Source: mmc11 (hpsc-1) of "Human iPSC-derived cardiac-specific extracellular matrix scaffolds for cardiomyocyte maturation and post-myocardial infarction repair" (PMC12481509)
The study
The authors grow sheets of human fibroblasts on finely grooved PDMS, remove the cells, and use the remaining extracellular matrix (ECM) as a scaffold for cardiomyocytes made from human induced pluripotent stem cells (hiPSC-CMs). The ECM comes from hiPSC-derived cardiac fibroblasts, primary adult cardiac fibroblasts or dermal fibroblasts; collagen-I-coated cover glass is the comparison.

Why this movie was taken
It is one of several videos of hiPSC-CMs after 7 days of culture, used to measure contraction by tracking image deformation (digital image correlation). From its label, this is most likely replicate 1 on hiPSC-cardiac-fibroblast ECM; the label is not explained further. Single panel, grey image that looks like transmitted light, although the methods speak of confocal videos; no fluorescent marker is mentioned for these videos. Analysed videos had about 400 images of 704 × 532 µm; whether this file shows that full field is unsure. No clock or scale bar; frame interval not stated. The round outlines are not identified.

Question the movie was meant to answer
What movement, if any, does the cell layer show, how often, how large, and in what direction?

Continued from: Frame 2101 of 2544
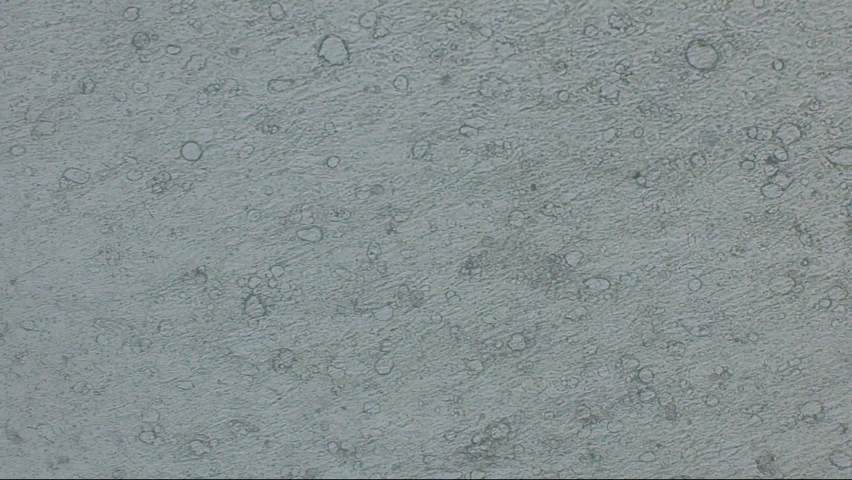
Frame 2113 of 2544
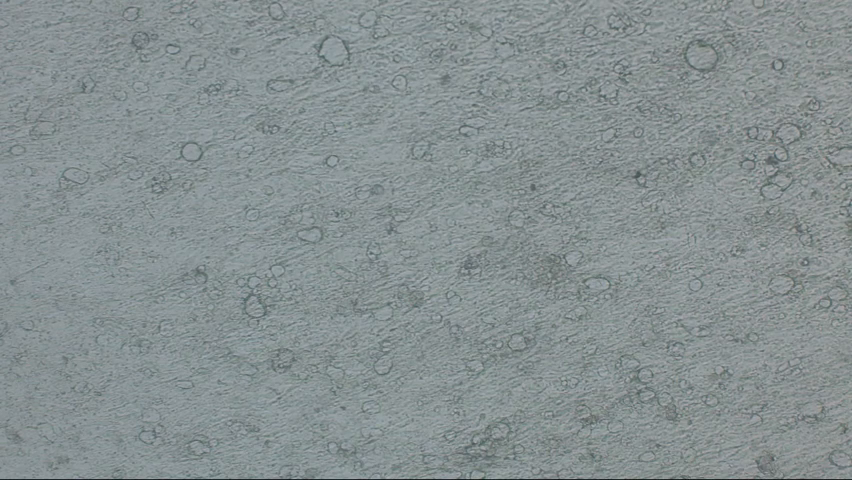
The cardiomyocyte layer is contracted throughout these 12 frames. It completes the rise of the beat that began just before, reaches its peak near frame 2106, and is about to let go at frame 2113. The few outlines that end a little away from their earlier positions, in mixed directions, are on patches that were still catching up when the interval began; the grain on those patches moves with them.

In the denser part of the sheet, a small ring between two larger ovals keeps its spacing because all three sit on material that moves together. Rings and grain that do not converge can therefore still be in a beating layer. The difference in timing between patches is only a few frames, short compared with the cycle, so the layer behaves as one coupled sheet, probably linked by gap junctions, with a small lag from one part to another.

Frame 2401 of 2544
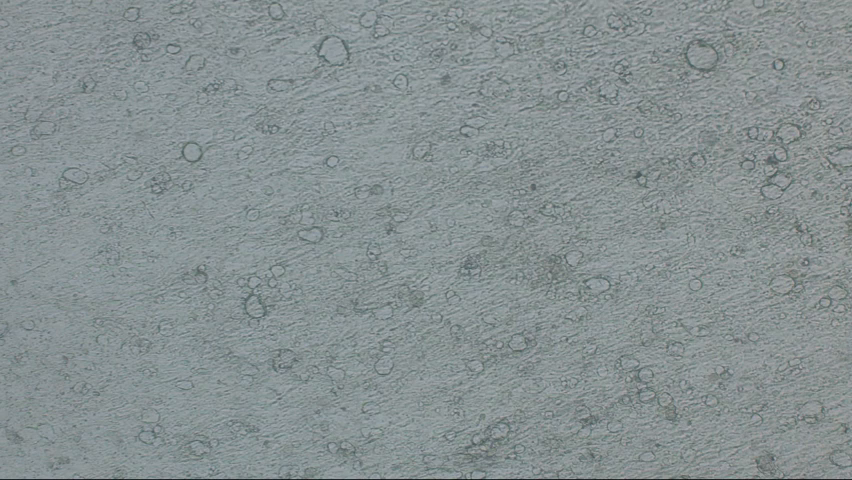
The cardiomyocyte layer releases the beat that was in progress, makes five more, beginning near frames 2153, 2205, 2261, 2314 and 2367, and is at rest by frame 2401. The intervals are 52 to 59 frames. Spacing of the beats is still regular, and their size is within a few per cent of the earlier ones, with the beat near 2205 the smallest at about a tenth below.

The single ring's small excursion is part of these beats, and the grain around it takes part. Between beats the outlines return to the resting positions they have held since early in the recording, to well within the size of a single beat's shift. So the contraction is elastic: the matrix and cell attachments store the pull and give it back, with no ratcheting, retraction or peeling.

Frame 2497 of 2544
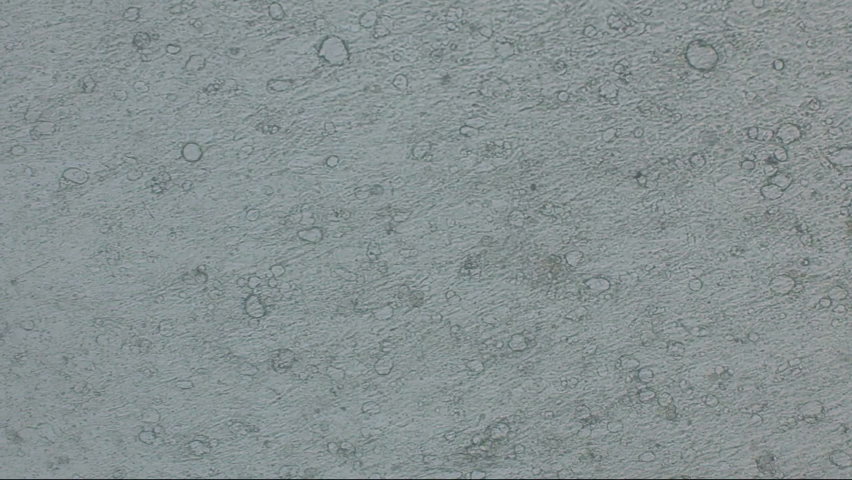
The cardiomyocyte layer makes two beats, beginning near frames 2423 and 2479, and frame 2497 catches the end of the second relaxation. The remaining difference of a few outlines from rest at that frame is the relaxation tail. The single ring, the granular cluster, the thick-rimmed oval and the grain between them pull and release together.

The interval of about 56 frames matches most earlier ones, so the rate is holding. The movement itself favours the field's long axis, which lies within about 20 degrees of the grain, and is roughly 1.4 times larger along the grain than across it. Local shortening is less tidy and shows no single preferred axis. Aligned matrix may therefore guide much of the pull, while uneven strength and attachment from cell to cell scatter the strain.

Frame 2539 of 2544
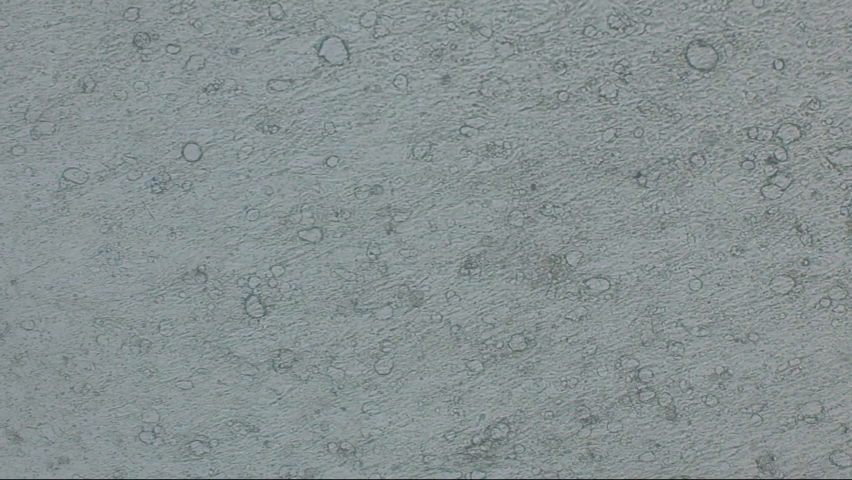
The cardiomyocyte layer makes one last beat, beginning near frame 2519 and almost fully relaxed at frame 2539. It comes only about 40 frames after the beat before it, yet it is of full size and follows a complete return to rest. An early discharge or missing frames could explain the short interval, and contraction alone cannot tell which.

In the middle of the sheet, the granular dark body, the larger ring farther along and the grain between them take part in the shift and return, but by so little that their arrangement looks unchanged at a glance. The sheet ends in the resting geometry it started with, after beating throughout, which fits stable attachment. The cells are therefore excitable and contractile. What remains unknown is their calcium and voltage, and whether the layer is paced from within this field or from outside it; a calcium or voltage signal would show both.

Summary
In cardiomyocytes generally, action potentials raise calcium, myosin pulls on actin, and gap junctions can spread the beat through a connected sheet. Aligned matrix would be expected to favour shortening along one axis. The layer here is apparently continuous, with a mostly shared oblique grain, but unstained contrast cannot separate cells from matrix or show sarcomeres.

The sheet beats rhythmically throughout. After what is probably the tail of an earlier beat in the first frames, 47 contractions begin between frames 39 and 2519, about 54 frames apart on average. Each rises within a few frames, stays above half its size for about 14 frames, and relaxes with a slower tail. The movement is too small to see by comparing widely spaced images: about 0.05% of the field's width in a typical place and up to about 0.2% in the most mobile patches. The same patches move the same way every time, and the resting geometry is kept from beginning to end, without creep, retraction or peeling. The field brightened over roughly the first 50 frames from illumination or exposure, separately from the beats.

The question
The layer moves, repeatedly and evenly. Most intervals are 50 to 60 frames; three, before the beats near 1454, 1719 and 2519, are only 40 to 44, which could be early beats or dropped frames. The rate in beats per minute cannot be given, because the frame interval is unknown and some frames may repeat. Beat size varies by only about 2%. Local shortening averages about 1% and exceeds 2% in the strongest places, while neighbouring material stretches by about as much, so net shortening of the field is near zero. The movement is about 1.4 times larger along the grain than across it, and its main axis lies within about 20 degrees of the grain; the strain itself shows no single preferred axis. Physical distances cannot be given without a scale.

Recordings from a second layer on hiPSC-fibroblast matrix, one on primary-fibroblast matrix and one on collagen also pulse rhythmically, so beating is not peculiar to this sample.

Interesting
First, a patch beside a large round outline at the edge of the field contracts before the far side whenever onset is caught part-way, for example near frames 206, 536 and 806. It could lie where excitation enters the field, be near a pacemaker, or shorten sooner after excitation. In other hiPSC-derived sheets, contraction starts at several sites although excitation spreads one way (PMC7511828). I am confident of the order, not of the cause. Voltage or calcium imaging at a higher frame rate would settle it.

Second, patches pull in different directions and net shortening cancels. This could reflect uneven strength between cells, uneven grip on the matrix, or passive cells between contractile ones. I am confident of the pattern. Troponin and adhesion staining of the same field, compared with the strain map, would separate these.

Third, many round outlines persist through all the beats and move with the grain around them, without visibly merging or swelling. They could be vacuoles, fluid blisters beneath cells, or rounded cells or debris stuck to the layer. That they ride with it is clear; their identity is unknown. Membrane and live/dead dyes with confocal z-stacks would help.

